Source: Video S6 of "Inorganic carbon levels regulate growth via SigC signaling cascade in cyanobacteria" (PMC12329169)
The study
The authors work with the cyanobacterium Synechocystis sp. PCC 6803 and ask how it adjusts growth to the available inorganic carbon. They use a strain, ΔrpoZ, that lacks the small ω subunit of RNA polymerase, and compare it with the control strain GT-T and with ΔrpoZ suppressor lines, in ambient air or in air with 3% CO2.

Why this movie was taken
It is one of a set of live recordings made to follow single cells of each strain directly under each gas condition. This one shows ΔrpoZ in ambient air. Cells were grown for one day in ambient air, diluted, and imaged in a 96-well plate in a controlled chamber (32 °C, constant light of 40 μmol photons m-2 s-1). Wide-field microscope with a colour camera; no fluorescent marker is mentioned, and the cells look blue-green on a pale background. Single panel, one frame every 2 min. The legend says 14 h, but the printed clock (HH:MM) runs from 00:00 to 11:36. Scale bar 5 µm. The frames carry no strain label; identification rests on the file's caption.

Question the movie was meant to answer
How do individual ΔrpoZ cells behave over several hours in ambient air, in number, size, shape and integrity?

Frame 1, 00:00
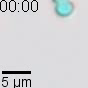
Synechocystis is a spherical cyanobacterium that lives by photosynthesis. Its thylakoid membranes carry chlorophyll and phycobilisomes, whose absorption gives these unlabelled cells their contrast, and Rubisco inside carboxysomes fixes CO2. Ambient air supplies little CO2, so cells normally rely on bicarbonate transporters and CO2-uptake complexes to feed the carboxysomes. A growing cell enlarges, constricts at mid-cell with the FtsZ machinery and splits into two, often leaving the daughters paired for a while.

ΔrpoZ lacks ω, a small RNA polymerase subunit that is dispensable for basic transcription. In cyanobacteria, its loss is known to change how the polymerase pairs with sigma factors, and so which genes are expressed. The recording asks whether such cells, held at low carbon in constant light, still grow, divide and stay intact.

At the start, the visible cell appears intact and well pigmented: it has a smooth, sharp outline and strong, fairly even absorption. It is nearly 3 µm across, somewhat large for the usual 2 µm or so, though blur may add to this. It joins a second lobe through a shallow waist, so it is probably dividing or newly divided. The partner is cut off by the field edge, and one frame cannot show whether division is progressing or stalled.

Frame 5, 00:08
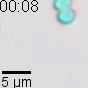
The two lobes are very probably the halves of one dividing cell, or daughters that have not yet separated. More of the partner has come into view, and it is nearly as wide as the first lobe and equally well pigmented, as expected from mid-cell fission. The waist between them remains broad, with no clear dividing line across it. Septum closure therefore cannot be judged, since blur could hide a thin wall.

The pair shifts about 1.3 µm over 8 minutes without visibly separating. Motile Synechocystis crawls with thick type IV pili, but a ΔrpoZ strain studied earlier was non-motile like its glucose-tolerant host [PMC3985657], and GT-T lacks the thick pili [PMC10068330]. Passive stage or liquid drift is therefore much more likely than crawling, though nothing else in view can serve as a reference.

Neither growth nor deeper constriction is detectable: the fully visible lobe stays near 3 µm across, with its outline and pigment intact. That does not show arrest in ΔrpoZ, because Synechocystis normally takes many hours to double.

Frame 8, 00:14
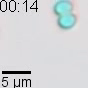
The ΔrpoZ pair can now be seen almost whole, and it looks like a nearly symmetric division. Each lobe is about 3 µm across with similar pigmentation, as expected when FtsZ places the constriction at mid-cell and shares thylakoids about equally. Their centres are only about 2.3 µm apart, less than one lobe's width, so the halves are still closely joined or pressed together. The band between them looks duller than the lobe centres. That may reflect a forming septum, but two curved cell surfaces bending the light would look much the same.

The pair moves another 0.9 µm or so over 6 minutes as a unit, keeping its spacing and nearly its orientation. This steady shift again fits drift better than pilus-driven twitching. A faint tint at the field edge beyond the upper lobe could be a third cell or only blur.

Neither lobe measurably grows, separates or loses pigment. Six minutes is too short to judge growth at low CO2.

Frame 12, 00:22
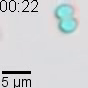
The ΔrpoZ pair stays joined and intact, with no measurable progress in growth or division over these 8 minutes. The upper lobe is now wholly in view and confirms a nearly symmetric constriction. The pair is about 5 µm long, and its lobe centres are still about 2.3 µm apart. Pigmentation remains strong in both halves, so there is no sign of lysis or loss of the photosynthetic membranes.

The band at the waist stays duller than the lobe centres, at roughly two thirds of their colour strength throughout. A lasting band keeps a forming septum, or less pigmented cytoplasm where the lobes meet, possible, but two curved surfaces bending the light would give an equally steady one. The possible third cell beyond the upper lobe looks less likely, because only a faint halo remains there.

The pair moves another 0.7 µm or so in small steps along the same course, again as passive drift would carry it. A pale, blurred smudge emerges at the opposite edge of the field. It could be an out-of-focus cell, but it shows no clear pigment.

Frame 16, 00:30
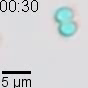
The ΔrpoZ pair remains one joined, intact unit, and division does not measurably advance. The lobe centres stay about 2.3 µm apart, each lobe is still near 3 µm across, and both keep strong absorption, so thylakoids and envelope appear undamaged.

The waist stays duller than the lobe centres in every frame of this interval, by about the same amount as before. A septum, or less pigmented cytoplasm where the lobes meet, remains possible, but curved surfaces are an equally good explanation. The notch itself has not deepened.

The pair moves only about 0.5 µm, nearly all in the first 6 minutes, and then almost stops. The faint smudge at the field edge shifts the same way by a similar amount, although it is too blurred to track closely. Two separate objects slowing together point to settling of the stage or medium rather than to crawling by the cells.

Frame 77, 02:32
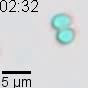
The ΔrpoZ pair has probably moved further through division during these two hours. A darker boundary now crosses the waist and closes off the lower lobe's outline, which fits an inward-growing septum, or daughter walls rounding up after closure. This strengthens the septum reading left open at 00:30. The boundary was already present by 02:02 and changes little over the next half hour. The shape of the pair supports it only weakly: the lobe centres are still about 2.4 to 2.5 µm apart, and the waist stays near 2 µm wide without lasting narrowing. A focus change or the pair settling flatter could produce part of the effect, and the daughters remain attached.

Growth is not clearly measurable, with lobes still about 3 µm across. A slow doubling would widen them by only about 5% in this time, near the limit of detection, so low-carbon arrest cannot be inferred. Strong pigmentation and unbroken outlines argue against lysis or extensive bleaching. The pair moves only about 1.2 µm in two hours, mostly in the first half of them, so the early drift has settled.

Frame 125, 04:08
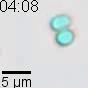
The ΔrpoZ pair probably continues to separate into two daughter cells, slowly and without coming apart. The boundary across the waist persists in every frame I checked, the lower cell has a nearly complete outline of its own, and the lobe centres are now about 2.7 µm apart. That persistence favours a septum, closed or nearly so, over a passing focus effect, although wide-field imaging cannot show whether the cytoplasm is sealed.

The upper cell may also be growing. It has become more oval, widening by roughly 10% along an axis across the pair, while the lower cell stays rounder and about the same size. The shape holds from 03:38 onward, but a slight tilt could mimic it. Synechocystis is known to divide in successive perpendicular planes, so this could be early elongation for the next division; no new furrow is visible.

Both cells keep their pigment and outlines, so low carbon has not caused visible lysis or bleaching.

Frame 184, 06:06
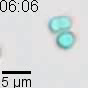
The upper ΔrpoZ cell is probably starting its next division, at right angles to the first. It has lengthened from about 3.4 to 3.9 µm across the pair, and by 06:06 it looks two-lobed, with a shallow notch on the side facing its sister and a faint duller band between the lobes. This strengthens the earlier suggestion of elongation and suggests that FtsZ-driven constriction has begun. The elongation holds through the last half hour, but the notch is clearest only in the last few frames, so a closed septum cannot be claimed.

The first division also advances: the sisters' centres are now about 2.9 µm apart and the lower cell has rounded up, yet they remain in contact. The lower cell shows no furrow, so it either lags or is elongating along the viewing axis.

Low carbon has therefore not stopped growth in the upper cell. Its paler, softer rim more likely reflects focus or tilt than pigment loss, and neither cell has lysed.

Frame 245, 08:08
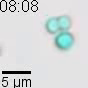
The upper ΔrpoZ cell's second division is now well advanced, which confirms the furrow I called only probable at 06:06. Its lobe centres have moved from about 1.2 to 1.8 µm apart, its length has grown from 3.9 to about 4.4 µm, and the notch now cuts in from both sides. This shape is already present by 07:38 and persists, so it is not a passing focus change. FtsZ-driven constriction and wall synthesis probably continue inward, but the daughters still touch and septum closure cannot be resolved.

The lower sister looks undivided at about 3.1 µm across, but it is probably growing too, along the viewing axis. The absorption through its centre rises by roughly a quarter over these two hours while its width barely changes, as expected if the light path through it lengthens. Focus could contribute, so a hidden division is likely rather than shown. The sisters therefore need not be out of step; in other Synechocystis work sister cells have closely matched generation times [PMC5310064]. The upper daughters' paler look probably reflects their shorter light path rather than bleaching.

All three bodies stay intact and clustered, so low carbon still permits growth and division here.

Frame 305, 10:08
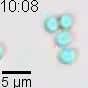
The lower ΔrpoZ cell turns out to have divided along the viewing axis, and its stacked daughters tip over into the plane. It looks like one strongly absorbing disc until about 10:00, when a crescent first shows at its edge, and becomes an offset, overlapping shape by 10:04. By 10:08 it is two rounded cells about 2.9 µm apart. One stays beside the upper daughters while the other lands on the far side. Eight minutes is far too short for growth and septation, so the division was built earlier, out of sight, as the slow rise in absorption suggested. Each daughter is also paler than the former disc, while the cluster's total absorption changes little, as expected once light crosses one cell instead of two.

Release of the last wall links or crowding may have let them topple; pilus-driven crawling is unlikely, because ΔrpoZ was reported non-motile [PMC3985657]. In other Synechocystis work, some new daughters move apart within 10–20 minutes of cytokinesis [PMC5310064].

The upper daughters, already distinct by 09:38, have moved from about 1.8 to 2.5 µm apart since 08:08, with a dark cleft between them, so their septum is probably closed.

The original pair is now four intact, pigmented cells, so low carbon has permitted one doubling in number. The smudge at the opposite edge now shows pigment and is very probably another cell.

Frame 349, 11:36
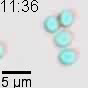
The four ΔrpoZ cells move slightly apart and no new division appears, as expected so soon after the last one. The upper right daughter shifts about 0.7 µm away from the cell below between about 10:42 and 10:56, opening a gap that then stays to the end. Its distance from its sister grows only from about 2.5 to 2.8 µm, with the cleft between them still visible. It seems to pivot around that contact, perhaps as remaining wall links loosen or growth pushes the cluster outward. One small step followed by 40 minutes of rest is unlike sustained crawling, and this strain background is non-motile [PMC3985657].

The upper daughters and the lowest cell look slightly oval, which could be early elongation, but the change is close to the blur and tilt limit and no furrow is visible. The cluster's total absorption does not measurably rise in this hour and a half, too short a time to judge growth.

Across the recording, one joined pair became four intact, pigmented cells, without lysis, bleaching or obvious swelling. This family therefore completed one doubling in number in 11.6 hours at low carbon: ω is not essential for growth and division here. The new cells are somewhat smaller than the starting pair, and the family's total absorption rises only about 1.4-fold, so growth in mass may have lagged behind division. One family cannot give the strain's growth rate, or a comparison with GT-T or 3% CO2.

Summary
Synechocystis feeds photosynthetic energy and concentrated inorganic carbon into growth. Each cell enlarges, then FtsZ-driven constriction and wall synthesis split it. Here one family of ΔrpoZ cells went through that cycle in ambient air. At 00:00–00:30 a joined pair about 5 µm long showed a broad waist. By 02:02 a boundary probably crossed it, fitting a septum closed or nearly so. From 03:38 the upper cell became oval. A furrow at right angles to the first was probable at 06:06 and clear by 08:08, and a dark cleft lay between the daughters by 09:38. The lower cell kept its width but absorbed more strongly from about 06:00, then opened from one disc into two cells between 10:00 and 10:08, so it had probably divided along the viewing axis. From then to 11:36 the four cells stayed clustered, spread slightly and did not divide again. FtsZ, carbon uptake and wall synthesis were not imaged; their roles come from other work.

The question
The movie answers this partly. Two joined bodies (00:22) became three visible bodies (08:08) and four cells (10:08, 11:36), one doubling in number. Cells stayed round to slightly oval and ended somewhat smaller than they began, without swelling or filaments. All kept pigment and outlines. Lysis would have been obvious: in the paper's movie of ΔrpoZ in 3% CO2, two cells burst between frames, leaving pale ghosts. ω is therefore not essential for growth, division or short-term integrity in ambient air. This agrees with published cultures, where ΔrpoZ doubled in about 11 h in air, like its control [PMC4227741], although many carbon-concentrating genes were down [PMC3985657]. In the companion movie of GT-T in ambient air, a pair also became four cells by about 10 h. Over about 11 h, total absorption rose roughly 1.4-fold here and twofold there, but one family each, focus and overlap make that only a hint of slower mass growth. Growth rate and rare cell death cannot be judged from one trackable family; another cell is cut off at the field edge. Internal damage and viability were not tested.

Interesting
1. The sisters chose different division planes, both perpendicular to the first: one in the image plane (06:06–08:08), one probably along the viewing axis (before 10:00). Successive planes are always perpendicular in Synechocystis followed in culture chambers (140 of 140 cells) [PMC5310064], which leaves the remaining angle free. The first is confident, the second inferred. Test: FtsZ fusion and membrane dye in three-dimensional time-lapse, in ΔrpoZ and GT-T.

2. The stacked daughters tipped apart within about 8 minutes (10:00–10:08), far faster than growth. An overlapping pair in the GT-T ambient-air movie opens within about 4 minutes, so this is not special to losing ω. A last wall link may have broken, or a cell simply lost balance. The rearrangement is clear, the cause is not. Test: faster imaging with a wall label and with altered wall hydrolases.

3. The family stayed clustered for over 11 hours, without sustained crawling. The GT-T family in ambient air also stayed together for 14 hours, so clustering alone needs no ω defect. ΔrpoZ and its glucose-tolerant host are reported non-motile, yet ΔrpoZ sticks more firmly to surfaces [PMC3985657]. Whether that stickiness adds to the clustering here is a guess. Test: gentle shear and surface-polymer staining beside GT-T.

